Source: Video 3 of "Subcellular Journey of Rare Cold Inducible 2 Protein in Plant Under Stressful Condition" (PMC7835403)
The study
The authors review RCI2 proteins, small hydrophobic membrane proteins with two predicted transmembrane domains whose expression is induced by salt, cold and drought. They discuss where these proteins are found in cells, their use as tracers in live imaging, and their possible roles in stress tolerance. The review includes the authors' own movies of RCI2 proteins from the oilseed crop camelina (Camelina sativa).

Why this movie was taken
It is one of six movies of camelina RCI2 proteins (A, B, C, E, F and G), transiently expressed in tobacco leaf cells. Green is taken to be the RCI2 protein fused to a fluorescent protein (GFP or YFP). By file order this should be CsRCI2C, but no label confirms it. There is one panel, with 30 frames of 512 by 512 pixels. No stress or drug treatment is stated for it; frame interval and scale are not given.

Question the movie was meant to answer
Where in the cell is the tagged protein found, and does its distribution change over time?

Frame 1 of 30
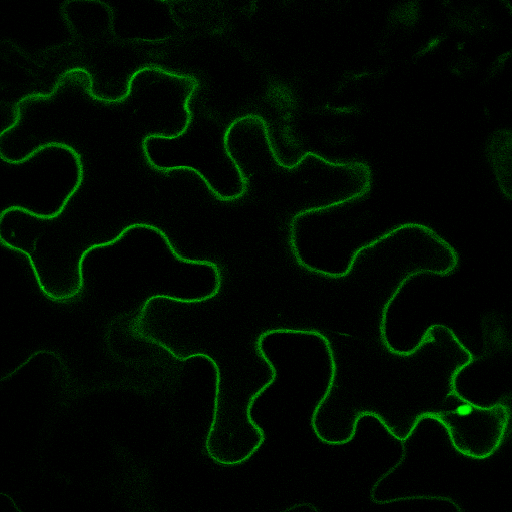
A tobacco leaf pavement cell is making the tagged camelina RCI2 protein, probably CsRCI2C, and holds most of it at its periphery. The signal traces the lobed outline that lets such a cell interlock with its neighbours, while the adjacent cells are nearly dark, as expected when transient expression reaches only some cells. The unlabelled interior is mostly central vacuole, which presses the cytoplasm into a thin layer against the wall. From other work, RCI2 proteins are small, two-pass membrane proteins associated with the plasma membrane and endomembranes, and actin–myosin streaming carries organelles through this layer and along strands crossing the vacuole.

The continuous outline fits plasma membrane, but at this resolution cortical cytoplasm or ER just beneath it could contribute. At a few lobes the signal widens into small wedges, probably where cytoplasm collects or the membrane tilts through the optical section. One intensely labelled, compact body sits in a narrow part of the cell near its edge, joined to a faint strand that probably is cytoplasmic. It could be a large endomembrane compartment or an overexpression aggregate; a nucleus is less likely given its small size. The next frames will test whether this body travels while the peripheral pool stays put.

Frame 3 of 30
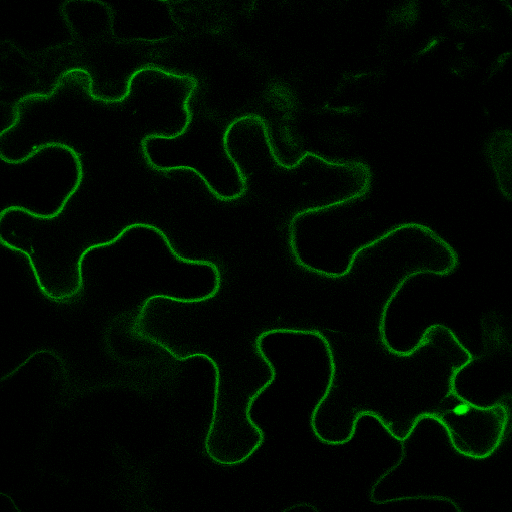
The intensely labelled body has begun to creep along the strand joined to it, while the peripheral pool of tagged RCI2 holds its place. Over the two steps it moves about a quarter of its own length away from the cell's end lobe, toward the main cell body. That exceeds the slight shift of the neighbouring outline, so it is not just sample drift. Its leading end also tapers into the strand, as if the body were being pulled or squeezed along a narrow cytoplasmic channel. Actin–myosin streaming is the probable driver, though passive drag by moving cytoplasm would look the same. A deformable body fits a membrane compartment or soft aggregate better than a rigid inclusion, but rotation could also alter its profile.

A second faint strand has become visible across the end lobe, and the wedge at a nearby lobe has slimmed, suggesting that the thin cytoplasm is rearranging beside a stable cell boundary.

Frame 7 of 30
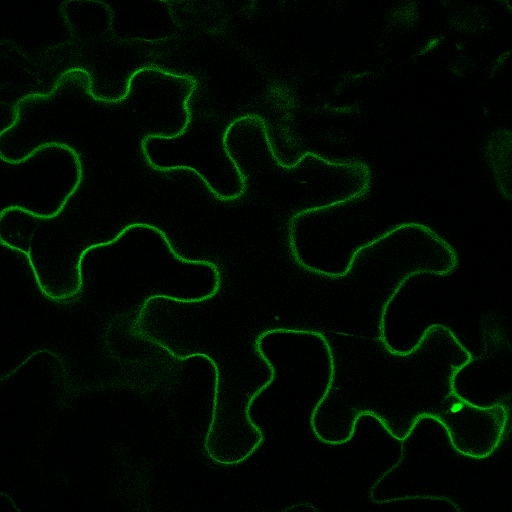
The labelled body is slowing as it moves toward the main cell body, and less of it lies in the optical section. Its centre advances about a third of its length over four steps, most of it in the first, then only inches along. Over the same steps its intensely labelled profile shrinks by about a third, the tapered tip is lost, and it ends as a shorter oval on a new, oblique axis. Rotation or gradual sinking of an irregular body could produce this without deformation, so the earlier "pulled or squeezed" reading is weaker. The strand ahead has faded to a trace with a small spot, so the track may have thinned or left the focal plane, and uneven streaming or brief tethering could explain the slowdown.

Elsewhere the cell remodels its thin cytoplasm. A short stub at one lobe becomes a fine strand bridging the vacuole to the opposite side, either extending or settling into focus, while the strand across the end lobe fades. The peripheral pool of RCI2 keeps its outline, as expected if most of it resides in plasma membrane pressed against the wall, though cortical ER remains possible.

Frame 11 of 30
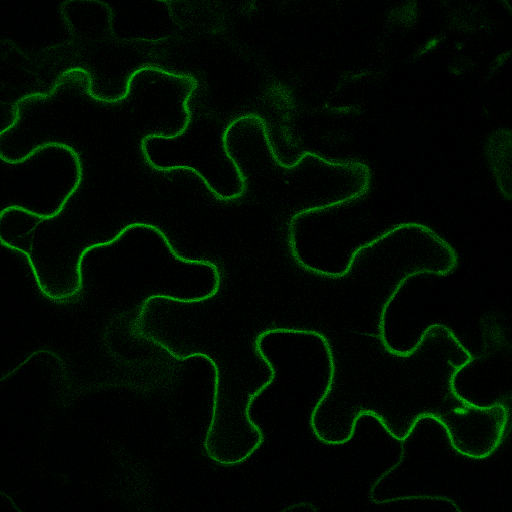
The labelled body stops advancing and drifts back toward the end lobe by about two-fifths of its length, also moving slightly away from the cell edge toward the vacuole. It probably sits in an eddying or loosely tethered pocket of cytoplasm rather than on a one-way actin track. Its signal drops sharply between frames 8 and 9 and a little further by frame 10, ending only modestly above that of the nearby cell edge, and the body looks flatter and less distinct. The peripheral RCI2 does not dim with it, which argues against general bleaching. Most likely the shrinking profile of the previous interval continues as the body sinks or tilts partly out of the optical section, though loss of protein from it cannot be excluded. Its end nearest the lobe stays linked to the peripheral layer by weaker signal.

The strand bridging the vacuole retracts or leaves focus, starting at the lobe where it first appeared, so the stub that remains is on the opposite lobe. A short spur near the neck lengthens slightly, and a branched strand in a small distant lobe becomes clearer, consistent with continuing cytoplasmic rearrangement beside a stable peripheral pool.

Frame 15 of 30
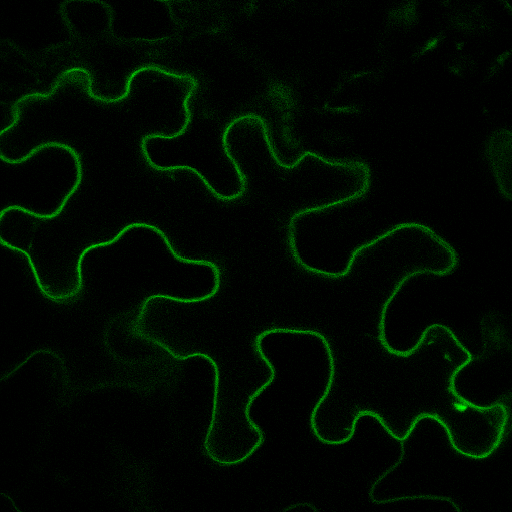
The labelled body settles against the cell's peripheral layer and regains much of its signal, while the peripheral RCI2 pool stays steady. It hardly moves along the neck. Instead it shifts sideways by a fraction of its length and narrows the dim cleft along its flank; its end nearest the lobe was already linked to the edge. Its profile becomes a blunt wedge. The recovery, clearest over the last two steps, favours the earlier idea that the body had tilted or sunk out of the optical section, and makes lasting loss of protein from it unlikely. Probably the cytoplasm around it is merging into the cortical layer as its faint strand disappears; the contact does not show membrane fusion.

The spur near the neck gives way to a detached speck, and another appears in the adjacent lobe. These could be small RCI2-bearing compartments carried by streaming, or strands cut in cross-section. The bridging strand's remaining stub and the branched strand in the distant lobe fade, so cytoplasmic remodelling continues inside an unchanged boundary.

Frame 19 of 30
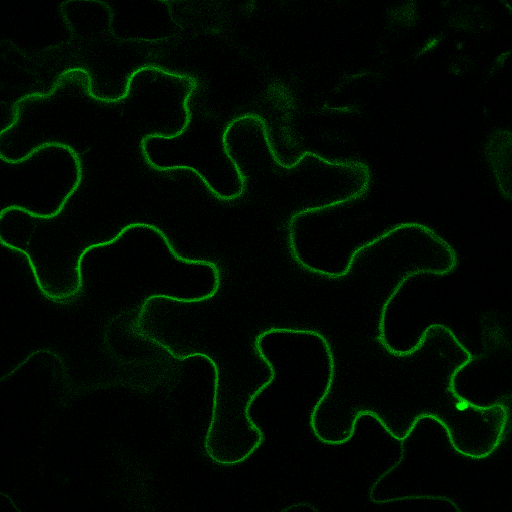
The labelled body parks against the cell's peripheral layer and no longer travels, while the tagged RCI2 around the boundary stays steady. Its wedge profile fills out into a compact oval and its signal climbs through frame 18, then holds. It has probably rolled or risen until its thickest part lies in the optical section, which extends the earlier tilting explanation. Rapid recruitment of RCI2 is possible, but neither the neighbouring edge nor the rest of the outline visibly loses signal. The rounded form suits a swollen endomembrane compartment or a dense protein–membrane aggregate, and saturated signal hides any internal structure that might tell them apart. Cortical cytoplasm or a membrane tether could be holding it there.

Smaller structures keep moving. The speck in the lobe beside the neck becomes indistinguishable from the edge. The one nearer the neck dims but persists, drifting by about half the large body's length farther into the cell interior, as a small compartment carried by streaming would. Faint dots come into view in the end lobe and in a lower lobe. Streaming therefore probably continues nearby, so the parking looks local rather than cell-wide.

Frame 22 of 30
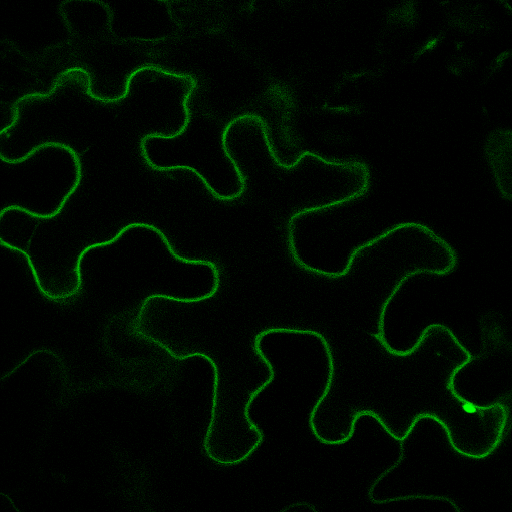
The labelled body starts moving again, sliding along the cell's peripheral layer toward the end lobe, so the earlier "parked" reading described only a pause. It barely moves at first, then makes its largest step between frames 20 and 21 and a smaller one after that, covering a little over half its length in all. It keeps touching the edge and ends as a slightly longer oval lying nearly parallel to it. The neighbouring RCI2-labelled boundary stays put, so whatever holds the body there allows sliding. Just ahead of it, a faint wisp of signal appears at the edge and reaches into the end lobe, probably cytoplasm gathering or a strand coming into focus. The body probably rides in cortical cytoplasm, pushed by streaming or pulled along actin, rather than being fixed to the plasma membrane. Its strong signal persists, with no sign that it is spreading into the peripheral pool.

A pointed spur grows into the cell interior by frame 21 from the same site where the bridging strand's last stub had faded, so a cytoplasmic strand is probably re-forming, or re-entering focus, at a lasting attachment point. The faint speck in the end lobe disappears, while the drifting speck near the neck sharpens and a fine thread now links it back to the edge, consistent with a compartment carried on a cytoplasmic strand.

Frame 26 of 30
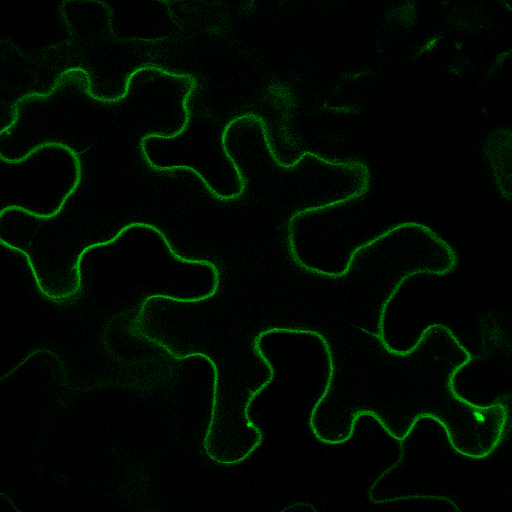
The labelled body pulls away from the cell's peripheral layer into the interior of the end lobe, so its close contact with the edge was reversible. It starts slowly, then travels about one body length in all, tilting from nearly parallel to the edge to a steep angle. A dim cleft opens behind it, yet signal about as strong as the edge itself still spans part of the cleft at frame 26, so complete detachment is not shown. The peripheral RCI2 outline stays intact. This weakens the earlier idea that the body was merging into the cortical layer, while leaving room for a thin cytoplasmic or membrane link; blur across so narrow a cleft could contribute. A faint strand runs from near its leading end across the lobe by frame 26, so the body is probably entering a transvacuolar cytoplasmic strand, driven by actin–myosin streaming. Its intensely labelled profile halves, mostly in the last two steps, through rotation or partial loss from the optical section.

The spur at the re-forming strand's site lengthens into a fine strand, mostly by frame 24, and runs at a new angle to the earlier bridge. A thickening on the edge of a lower lobe, faint until now, brightens abruptly into a small spot at frame 26, perhaps a compartment carried into focus. The speck near the neck brightens at frame 24, then dims while keeping its thread to the edge.

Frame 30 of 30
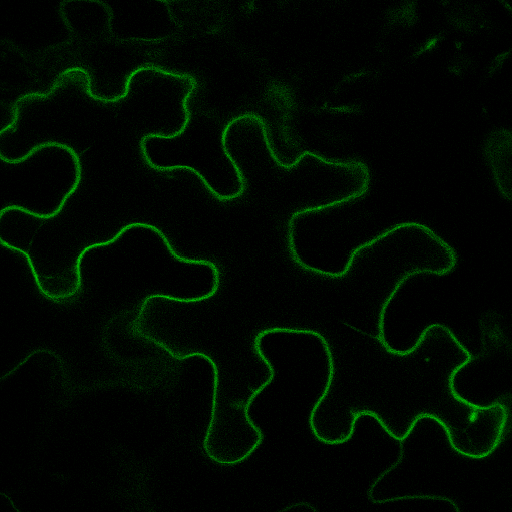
The labelled body swings through the end lobe on a narrow link to the peripheral layer, and its label wanes further. It shifts about half its length toward the neck and its tilt reverses. The signal spanning the cleft narrows into a distinct neck by frame 28, while a fine strand from the body's opposite tip forks within the lobe, its arms reaching toward different parts of the lobe wall. The body therefore probably hangs in a branched cytoplasmic strand that streaming or actin–myosin tension repositions. This supports the transvacuolar-strand idea, though a plasma membrane tether could look similar. Its signal falls most between frames 27 and 28, again fitting tilting or sinking out of the optical section, since the edge does not dim with it.

The spot in the lower lobe peaks at frame 27, travels along the edge, then fades into a diffuse patch farther inside. A bead on the re-formed strand shifts back and forth with little net travel, then is no longer distinct at frame 30. The speck that left the edge near the neck advances again, most of a large-body length deeper into the vacuolar region, and sharpens as its thread drops from view. A new fine strand also crosses a distant lobe.

Over the movie, most RCI2 therefore keeps a stable peripheral distribution, consistent with plasma membrane, while a small internal pool moves and pauses. Cortical ER is not excluded, and no exchange between the pools is visible.

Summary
A tobacco leaf pavement cell keeps most of its tagged RCI2, probably CsRCI2C, in a thin, lobed layer at its periphery, where the central vacuole presses cytoplasm and plasma membrane against the wall. This pool holds its outline and, within about a tenth, its strength from frame 1 to frame 30. A small internal pool moves. One intensely labelled body creeps toward the main cell body while its visible profile shrinks (frames 1–7), drifts back and dims (frames 8–11), then settles against the peripheral layer and brightens (frames 12–18). It slides along that layer toward the end lobe (frames 20–22), pulls away into the lobe by frame 26 without clearly losing its link to the edge, and ends dimmer, hanging between a short neck to the periphery and a forked fine strand (frames 28–30). A small speck leaves the edge near the neck and drifts steadily inward (frames 14–30), and a strand fades to one lobe and then re-forms there. Actin–myosin streaming, known from other plant cells, probably drives this motion; the dimming probably reflects tilting or sinking out of the optical section. Real times cannot be given because the frame interval is unknown.

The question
The movie answers the question partly. Tagged RCI2 lies mainly at the cell periphery, consistent with plasma membrane, and a minor share occupies a large compact body, small specks and thin strands inside the cell. The overall distribution does not change: frames 1, 15 and 30 show the same outline. The internal pool does shift, shown best by the body in frames 1, 7, 22 and 30 and by the bridging strand at frame 7. No exchange between pools is visible. Without a membrane or ER marker, plasma membrane cannot be separated from cortical ER or cytoplasm; three pea RCI2–GFP fusions in the same kind of leaf cell largely overlapped an ER marker, which its authors treat as preliminary (PMC13754750). The body remains unidentified, and no label confirms which RCI2 this is.

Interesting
First, the labelled body reverses, pauses and slides along the periphery before pulling away (frames 7–26), yet signal joins it to the edge throughout. This suggests a flexible tether or eddying cytoplasm rather than a one-way track. I am confident of the motion, but not of its cause, and blur could exaggerate the link. Latrunculin B or a myosin inhibitor, with an actin marker, would test it.

Second, a single body carries far more label than the specks and, at its strongest, more than the edge. It could be a swollen endomembrane compartment or an overexpression aggregate; I cannot choose. Its motion does not decide, since inclusion bodies of a foreign protein are reported to move in plant cells much as organelles do (PMC13680970). ER, Golgi, endosome and vacuole markers, weaker expression, and photobleaching of part of the body would help.

Third, RCI2 signal appears in fine strands crossing the vacuole (frames 7, 26 and 30), where no plasma membrane is expected. One strand dwindles to a nub at one lobe and grows out again from the same site at a new angle (frames 11–24), which suggests a lasting attachment point, though focus could contribute. The signal probably means some protein lies in ER or mobile compartments; I am moderately sure, since free, cleaved fluorescent protein would look similar. An ER marker and an immunoblot for cleavage would distinguish these.

